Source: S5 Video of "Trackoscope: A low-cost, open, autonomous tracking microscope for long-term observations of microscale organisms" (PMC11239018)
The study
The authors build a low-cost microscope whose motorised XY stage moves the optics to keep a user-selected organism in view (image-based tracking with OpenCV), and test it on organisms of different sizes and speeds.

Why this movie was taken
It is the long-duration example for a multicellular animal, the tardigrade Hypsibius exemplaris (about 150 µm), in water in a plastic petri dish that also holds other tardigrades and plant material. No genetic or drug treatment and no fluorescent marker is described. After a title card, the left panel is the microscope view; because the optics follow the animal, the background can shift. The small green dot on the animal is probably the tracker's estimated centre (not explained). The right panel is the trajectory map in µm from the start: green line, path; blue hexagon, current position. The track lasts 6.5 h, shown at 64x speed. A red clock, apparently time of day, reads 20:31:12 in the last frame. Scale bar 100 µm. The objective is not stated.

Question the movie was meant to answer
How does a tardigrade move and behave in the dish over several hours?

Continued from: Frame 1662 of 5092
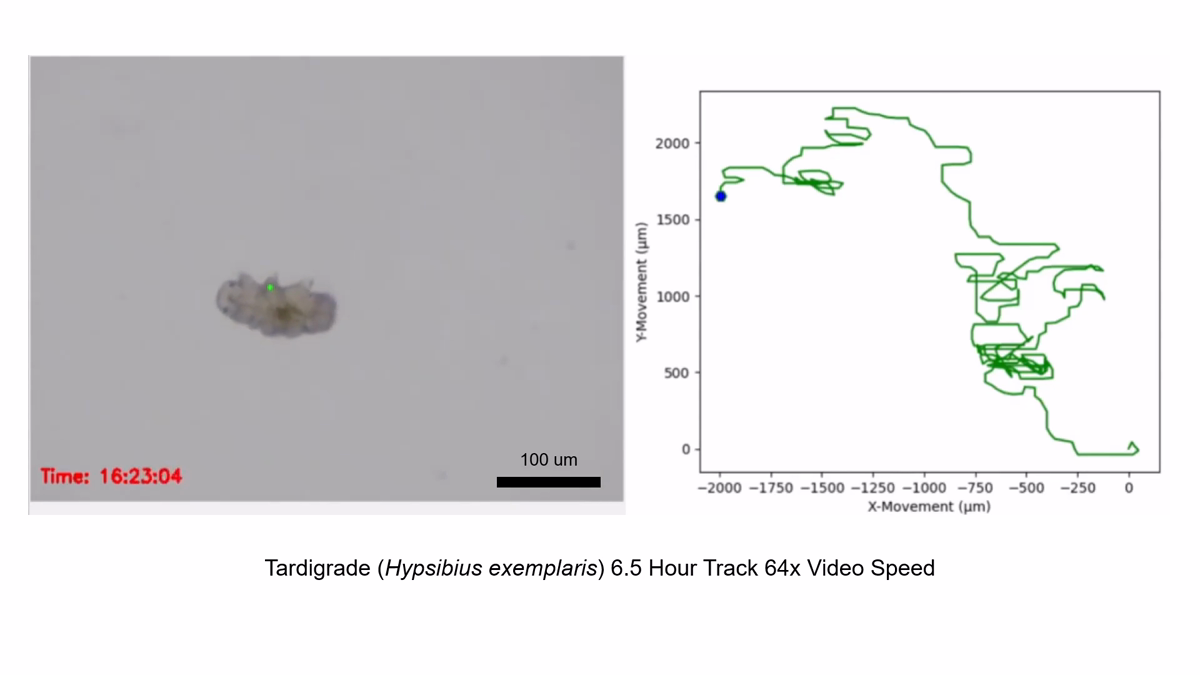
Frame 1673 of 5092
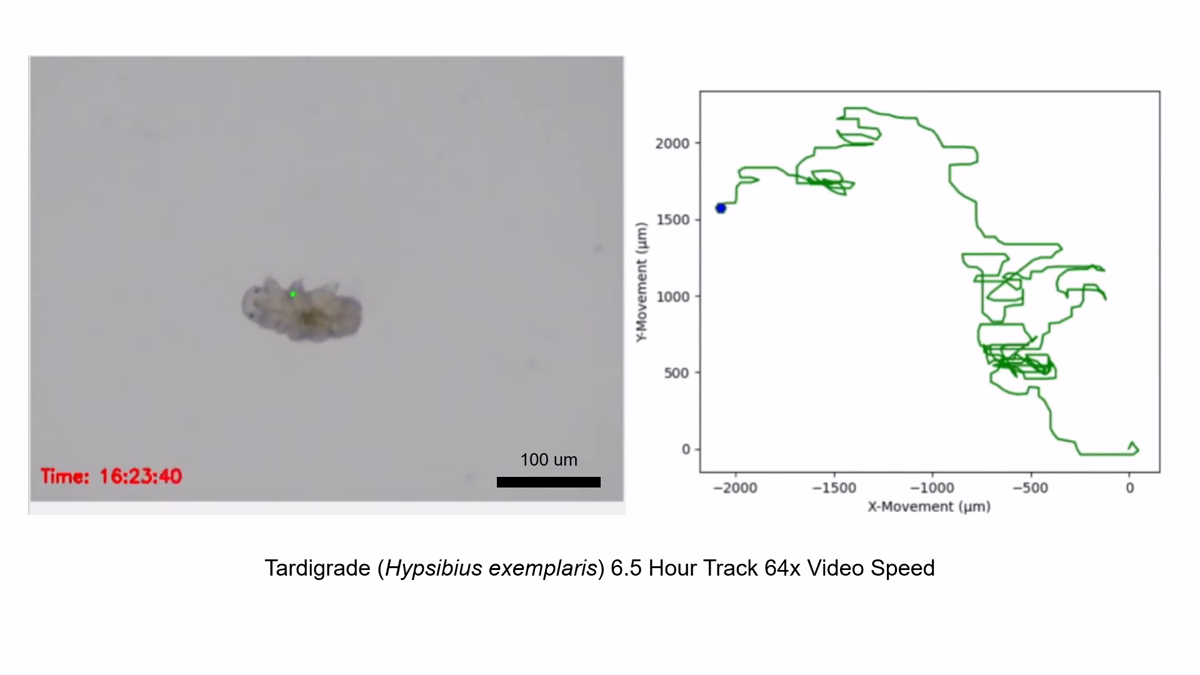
The tardigrade continues its stay, barely moving over these 36 s. Its position relative to the nearby specks changes by only a few micrometres, whereas its usual 1–2 µm/s would have carried it about 35–70 µm. The map's step of roughly 100 µm is therefore not travel; the animal and specks shift together by only about 30 µm as the view moves.

Its body stays about 120 µm long and holds nearly the same slightly oblique pose, with both eyes visible and three legs projecting along one side. Only the front legs' outlines change slightly, so small limb movements or a slight tilt are possible. Trunk muscles and body-cavity pressure are probably holding this shape steady, and the lack of bending or obvious stepping now favours a quiet pause over vigorous slipping. Such a brief interval cannot distinguish rest from a gripping stance. The dark middle is probably gut content, but feeding is not visible.

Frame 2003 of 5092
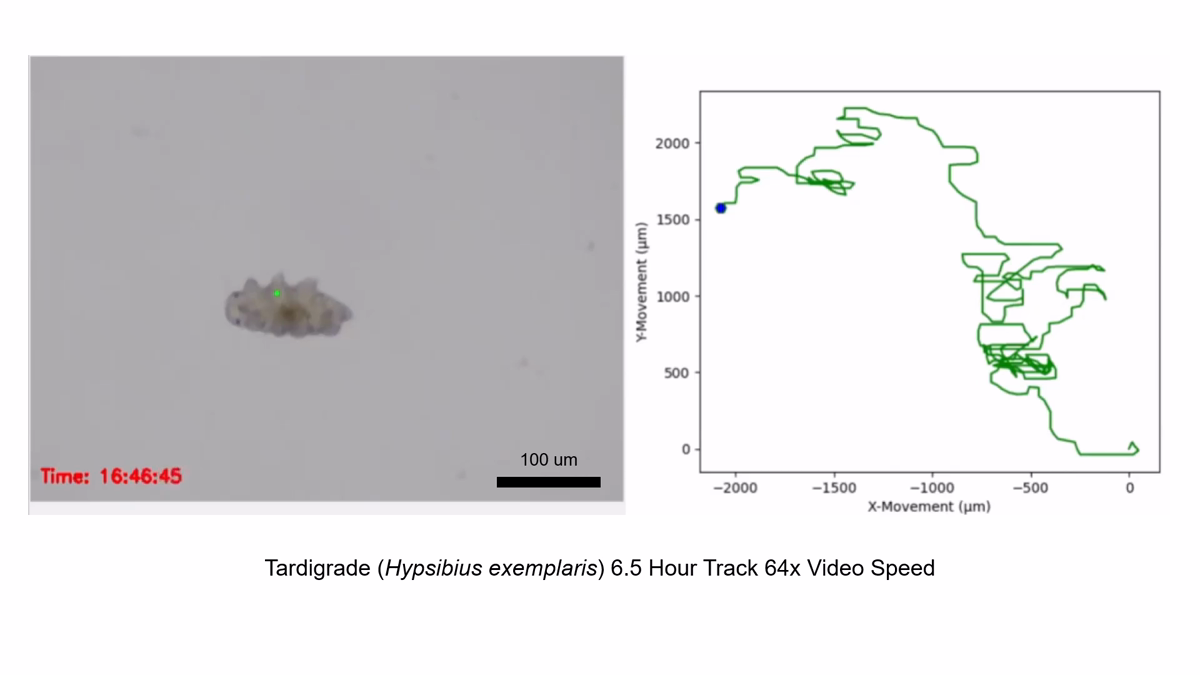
The tardigrade remains in its stationary bout, now at least 39 minutes long and the longest confirmed so far. Over these 23 minutes it shifts by only a few micrometres relative to the nearby specks, so the flat map is believable here.

It is still not inert. The rear swings about 10–15° from the earlier axis by 16:27:33, exposing the hind legs, and this oblique pose is largely held until 16:42:55. By 16:46:45 the body is nearly back in line. Slow, uneven trunk muscle contraction probably makes these adjustments, with the front end pivoting little. Both eyes and the spread legs stay visible throughout.

Such lasting stillness strengthens the case for rest over failed walking. Small posture changes and a body still about 120 µm long fit poorly with the stiff, swollen, immobile state described in oxygen-starved tardigrades. Early moult or simple fatigue remains possible. The dark gut region looks unchanged, giving no sign of defecation.

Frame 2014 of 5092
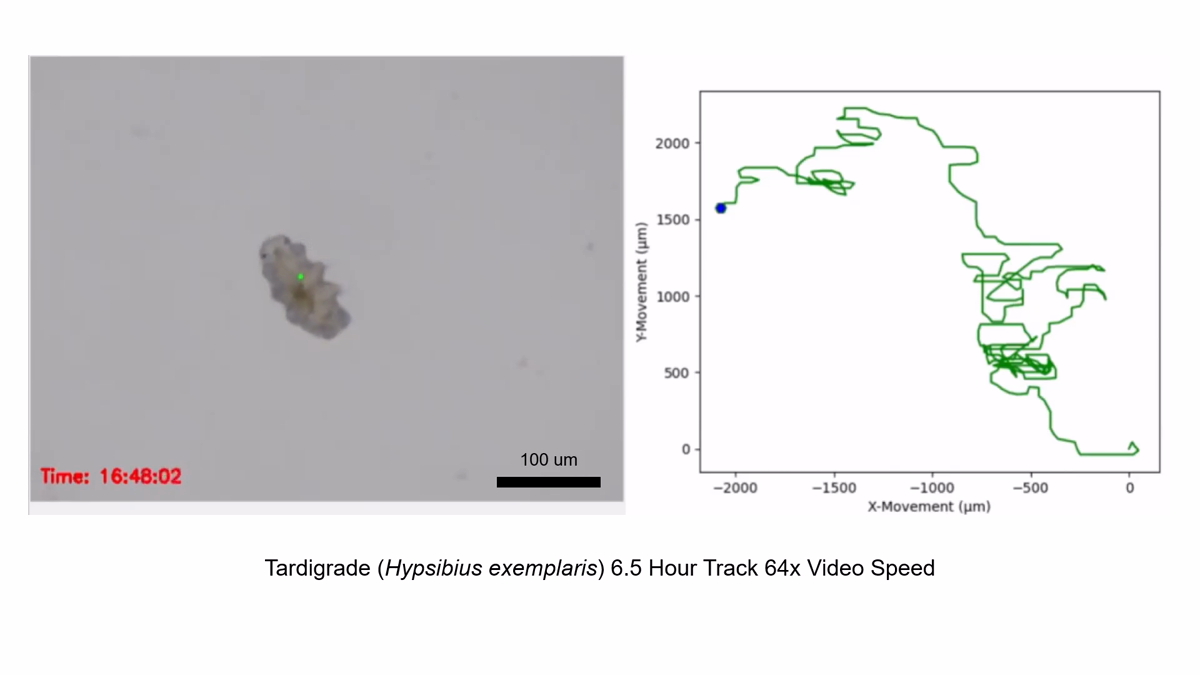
The tardigrade breaks its long stillness with a brisk turn on the spot, the largest reorientation since it stopped, but it does not yet travel. Its body axis swings about 50° while the specks hold their places. Roughly 35–40° of that comes by 16:47:21, and the rest follows more slowly by 16:48:02. The head sweeps some 75 µm but the rear shifts only about 15–20 µm, so the animal now pivots near its hind end, the reverse of the earlier swings of the rear.

This fits hind claws gripping the plastic while front legs and trunk muscles push the body round, in keeping with the gripping role of the hind legs on gel. The trunk ends nearly straight, so the turn is more than a lasting bend. Both eyes stay visible, which argues against a roll.

The coordinated turn further supports rest over an immobile state. It may precede departure or be another adjustment, since the midbody moves only about 20 µm.

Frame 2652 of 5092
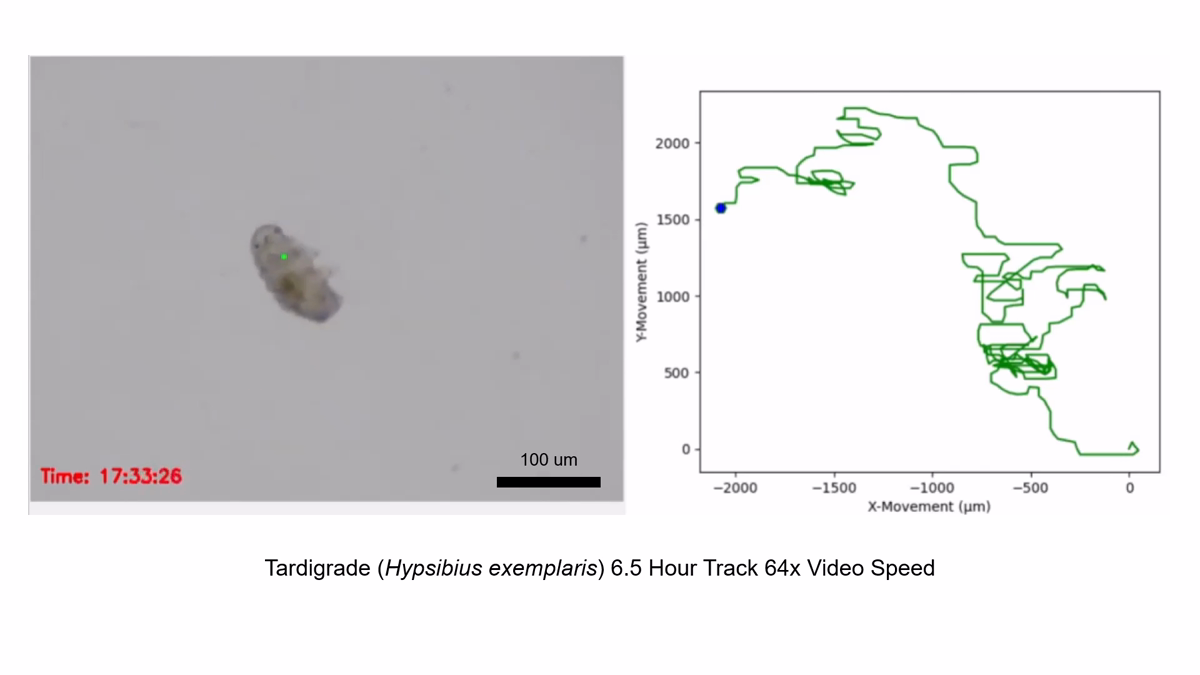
The tardigrade does not follow its turn with departure; it undoes it, then repeats it. Its axis swings back almost completely, by about 47°, between 16:48:02 and 16:51:52, rests there for a minute or so, and turns out again by about 45° by 16:55:02. It then stays at this spot, bringing the stationary bout to about 86 minutes. Its body ends only about 10 µm from where the interval began relative to the specks, so the brisk turn now looks like one of a series of pivots in place, and the flat map is real.

Between these swings and 16:58 the body shortens further, from about 120 to 107 µm, and only slowly regains 115 µm or so. Trunk muscles are therefore probably still active while the legs make no headway. Later adjustments are slower: the axis drifts by 15–20° by 17:11:40 and mostly back, while the legs change how far they spread. Both rows show at 17:18:07 and 17:25:45, but by 17:33:26 one flank is smooth and only the opposite legs project. With both eyes still visible, a slight roll or tucking of those legs is more likely than a full turn onto its side.

Turning back and forth without progress fits rest interrupted by bursts of activity, but the animal could also be stranded on its back, reaching for a hold. Individual steps would be missed at this sampling.

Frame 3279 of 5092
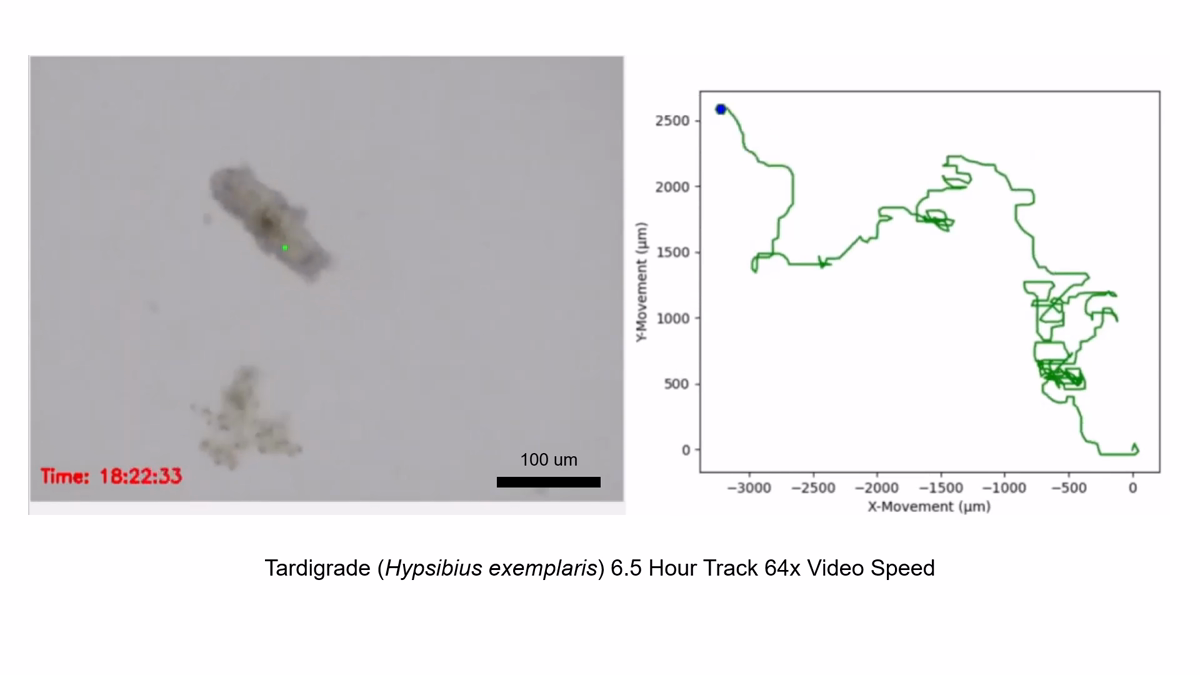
The tardigrade ends its long stay and travels again, with its trunk bending and lengthening. It keeps its place until 18:04:50, making the bout about 117 minutes, with only small swings of the body axis and changes in leg spread. During the last part it lengthens from about 115 to 130 µm, then is near 120 µm just before it leaves. At 18:05:24 it turns, by 18:06:04 it is bent on its side, and by 18:07:23 it has shifted away, curling and reopening as it had before the stay. Five and a half minutes of record are missing between 18:07:23 and 18:12:57, after which it lies about 300 µm away on the map. By 18:15:29 it is roughly 900 µm from its resting place, and by 18:22:33 it is straight, about 1.2 mm further on, and about 100 µm from a plant-like clump.

Recovery without outside contact in view favours reversible rest over injury or oxygen starvation, though righting itself after being stranded remains possible. The last leg averages nearly 3 µm/s net on the map, perhaps its fastest crawling so far; a landmark shared by the last views agrees with about 3 µm/s. The body has stretched to about 150 µm, probably as trunk muscles relax and cavity pressure extends it. A tracker switch to another animal is possible only across the gap, since neighbouring views are otherwise continuous.

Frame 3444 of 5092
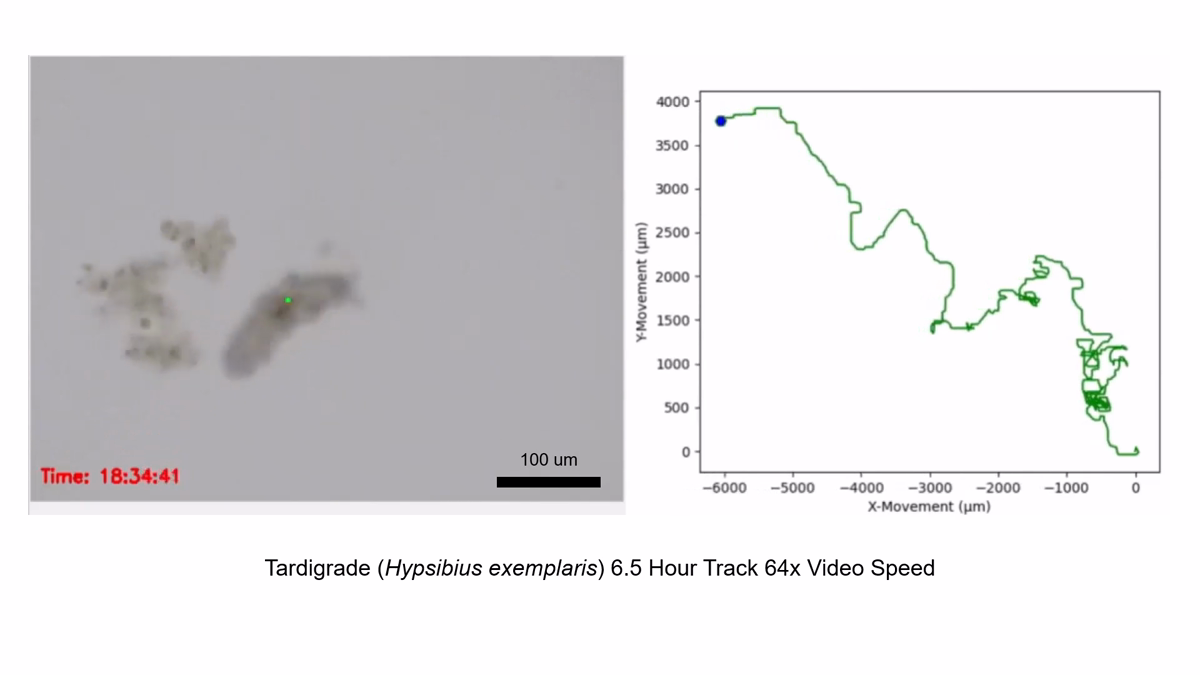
The tardigrade is now in sustained travel, crawling with its head leading through several turns. The map puts it about 3 mm away after 12 minutes, a net 4 µm/s, rising to 6–7 µm/s between 18:28:21 and 18:32:50. Debris shared by successive views moves past at about 3 µm/s at 18:27:43–18:28:21 and again at 18:34, which supports real travel, but no landmark checks the fastest stretch.

Eye spots mark the blunt end, while splayed hind legs trail at the narrower end. Alternating straight and arched trunk poses fit muscle-driven steering while the legs propel the body. Better claw grip or faster stepping could explain the speed, but neither can be resolved.

The animal meets a clump with its front end at 18:25:07, has its head against it at 18:25:48, and then crawls across it so that its hind end overlaps it at 18:26:24. The clump shifts and turns, yet the animal leaves without it. Probing or brief hold by the front claws is possible, but contact does not necessarily snag or hold it. The longer body and faster pace persist, keeping a tracker switch across the missing minutes an alternative to recovery after rest.

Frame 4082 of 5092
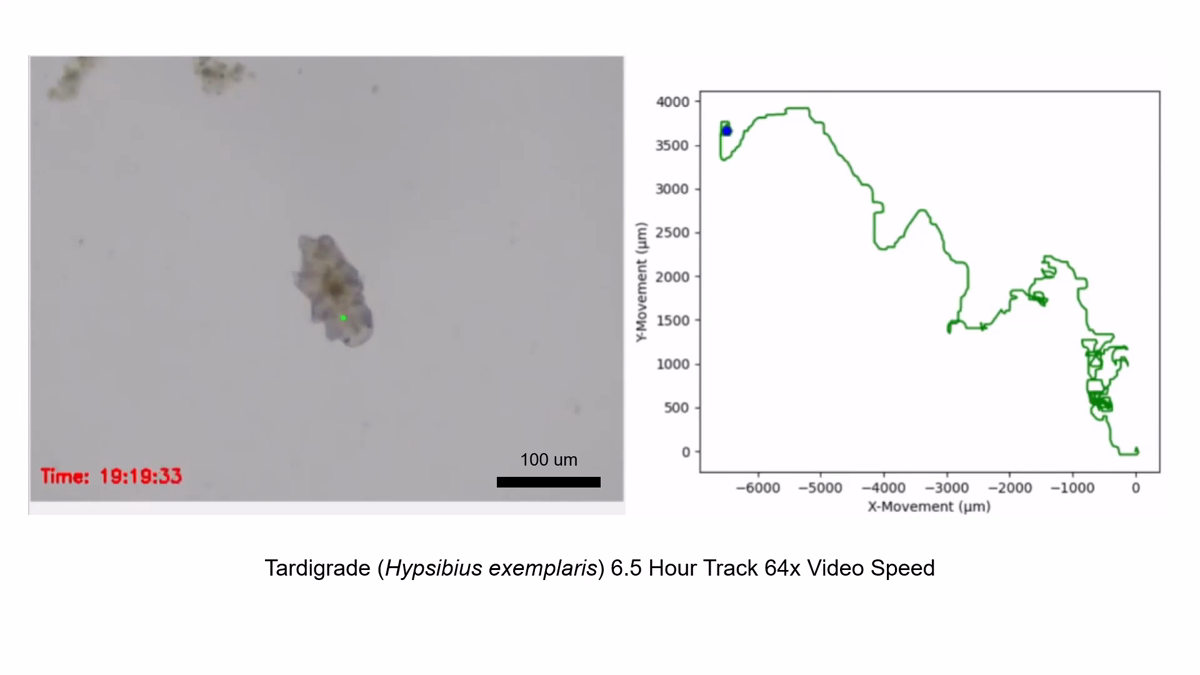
The tardigrade turns back on its path, then stops and settles into a second long rest-like bout. At 18:35:24 its flank touches a clump, and it crawls on without it; the map then shows a hook of about 1 mm. It curls tightly at 18:37:55 and again between 18:42:24 and 18:43:43, reorients, and comes to rest at 18:45:36. From then on it keeps its place relative to clumps some 200 µm away, without touching them. The small map steps after that are therefore not travel, and the stay has lasted at least 34 minutes.

The stop comes first and the contraction later. The animal lies still for about seven minutes at 160–165 µm with the hind legs trailing, then shortens to about 130 µm between 18:52 and 18:58 and changes little afterwards. It also broadens, as expected when longitudinal trunk muscles shorten a fluid-filled body of fixed volume. Shortening is therefore probably part of settling into rest rather than its cause. The spread legs and visible eyes again argue against a tun.

This repeats the earlier bout, in which the body also shortened minutes after the animal had stopped, so one animal can show both lengths, and my length argument for a tracker switch loses force. The eyes at the blunt end again lie opposite the splayed hind legs.

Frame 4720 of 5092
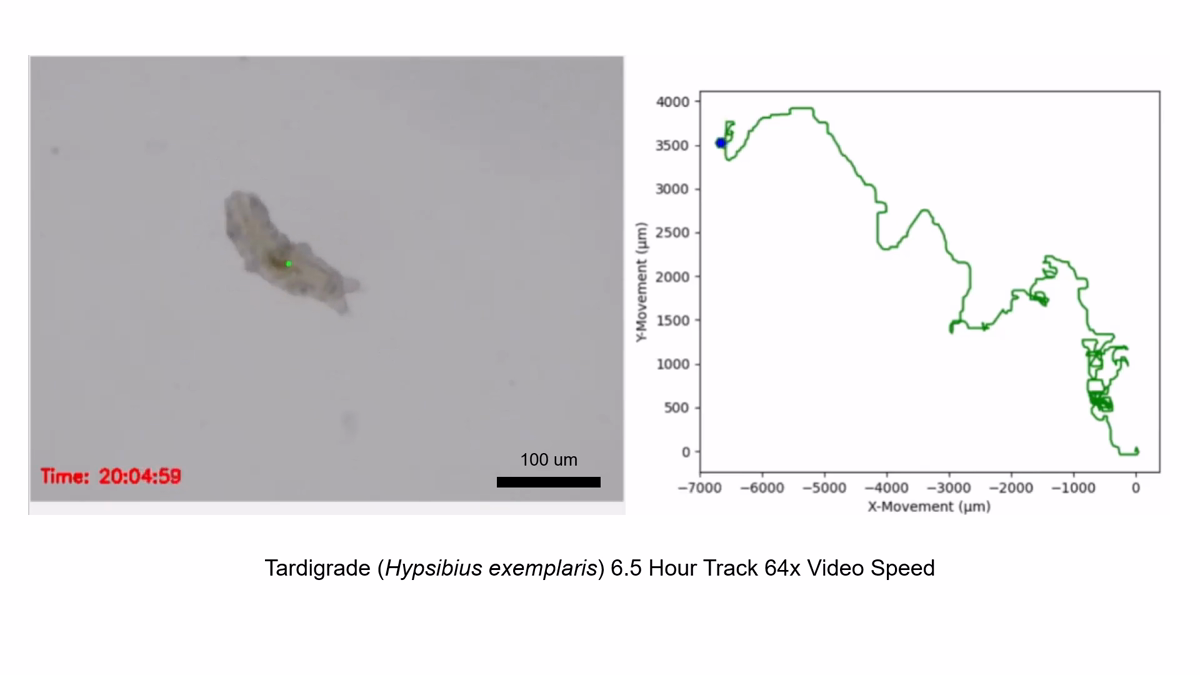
The tardigrade ends its second rest-like bout and stretches out to travel again. It holds its place until 19:59:12, about 74 minutes in all, against roughly 117 for the first. This stay is quieter: views about 80 s apart show no pivots like those of the first bout, length stays near 120–125 µm, and the body axis and spread legs barely change.

Departure is then quick. At 19:59:52 the animal bends sharply, and by 20:00:29 it has moved off head first, long and slim with the hind legs trailing. It wanders through several turns, and by 20:04:59 it is about 160 µm long with its head pointing almost opposite its resting direction. Trunk muscles have probably relaxed, letting cavity pressure lengthen the fluid-filled body as its width falls. The map's net shift is only about 240 µm in five minutes, so it has left its place without yet setting a course.

A second cycle of stillness, shortening and stretching strengthens reversible rest over injury or lasting oxygen starvation. It also further weakens body length as evidence for a tracker switch. What triggers departure is unknown; no contact is visible.

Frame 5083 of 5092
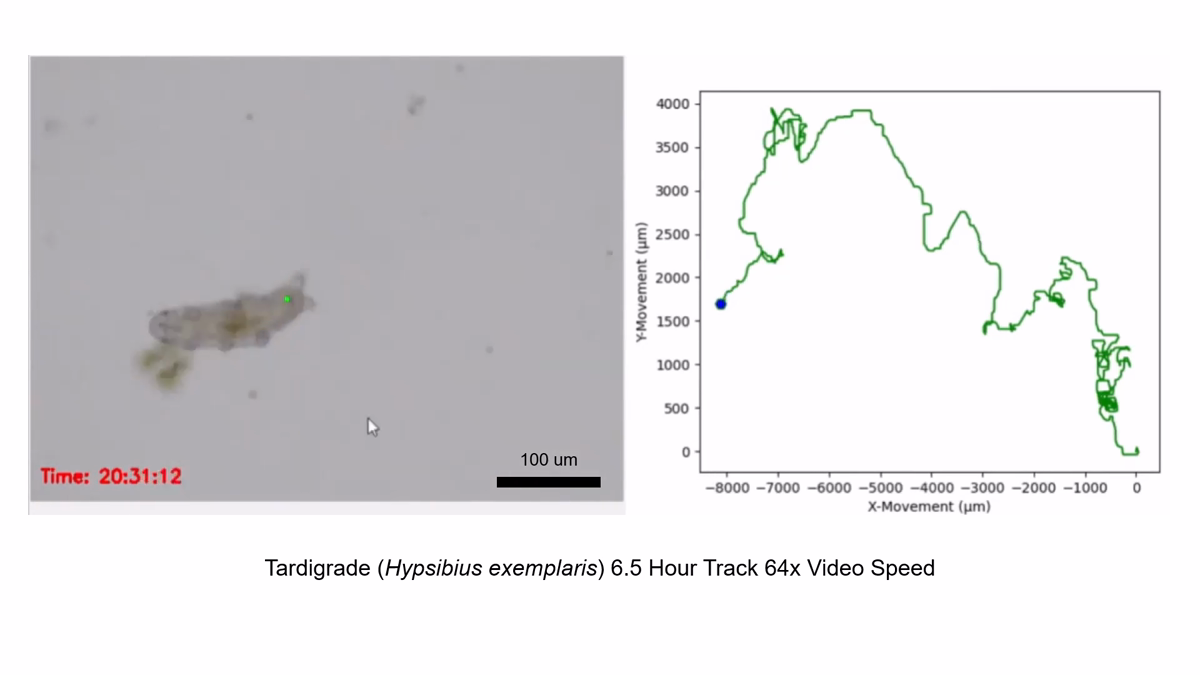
The tardigrade confirms its departure from rest: it first circles locally among clumps and other tardigrades, then travels, and ends by pushing or carrying a clump. Until 20:17:49 it loops within about 800 µm on the map. The clump pair in view from 20:05:40 is probably the one near its resting place. At 20:08:13 it curls round one of these clumps, which is left turned; by 20:08:50 the animal is free. Another tardigrade's dark head shows at 20:05:40, and from 20:08:13 a paler, smaller animal lies nearby and, from 20:08:50 to 20:15:54, keeps its place within about 20 µm. The tracked animal comes within about 130 µm of it, centre to centre, curling and reopening, but no contact is seen.

A direct run follows, about 1.7 mm in 4.5 minutes, or 6–7 µm/s net, matching its fastest earlier travel. It slows and reverses among debris around 20:25, then covers about 1 mm at nearly 4 µm/s. The blunt head leads while the splayed hind legs trail, and the body mostly stays near 150–160 µm. Long trunks thus recur with faster travel and short ones with rest; in other work, too, relatively slimmer individuals walked faster [PMC11410187].

From 20:27:23 to the end a greenish, probably plant-derived clump stays at its front end while the background moves past, over roughly 850 µm on the map. Front claws are probably hooked in it; probing or feeding cannot be resolved. Unlike the first clumps, this load does not stop it. After six hours it lies about 8.3 mm from its start on the map.

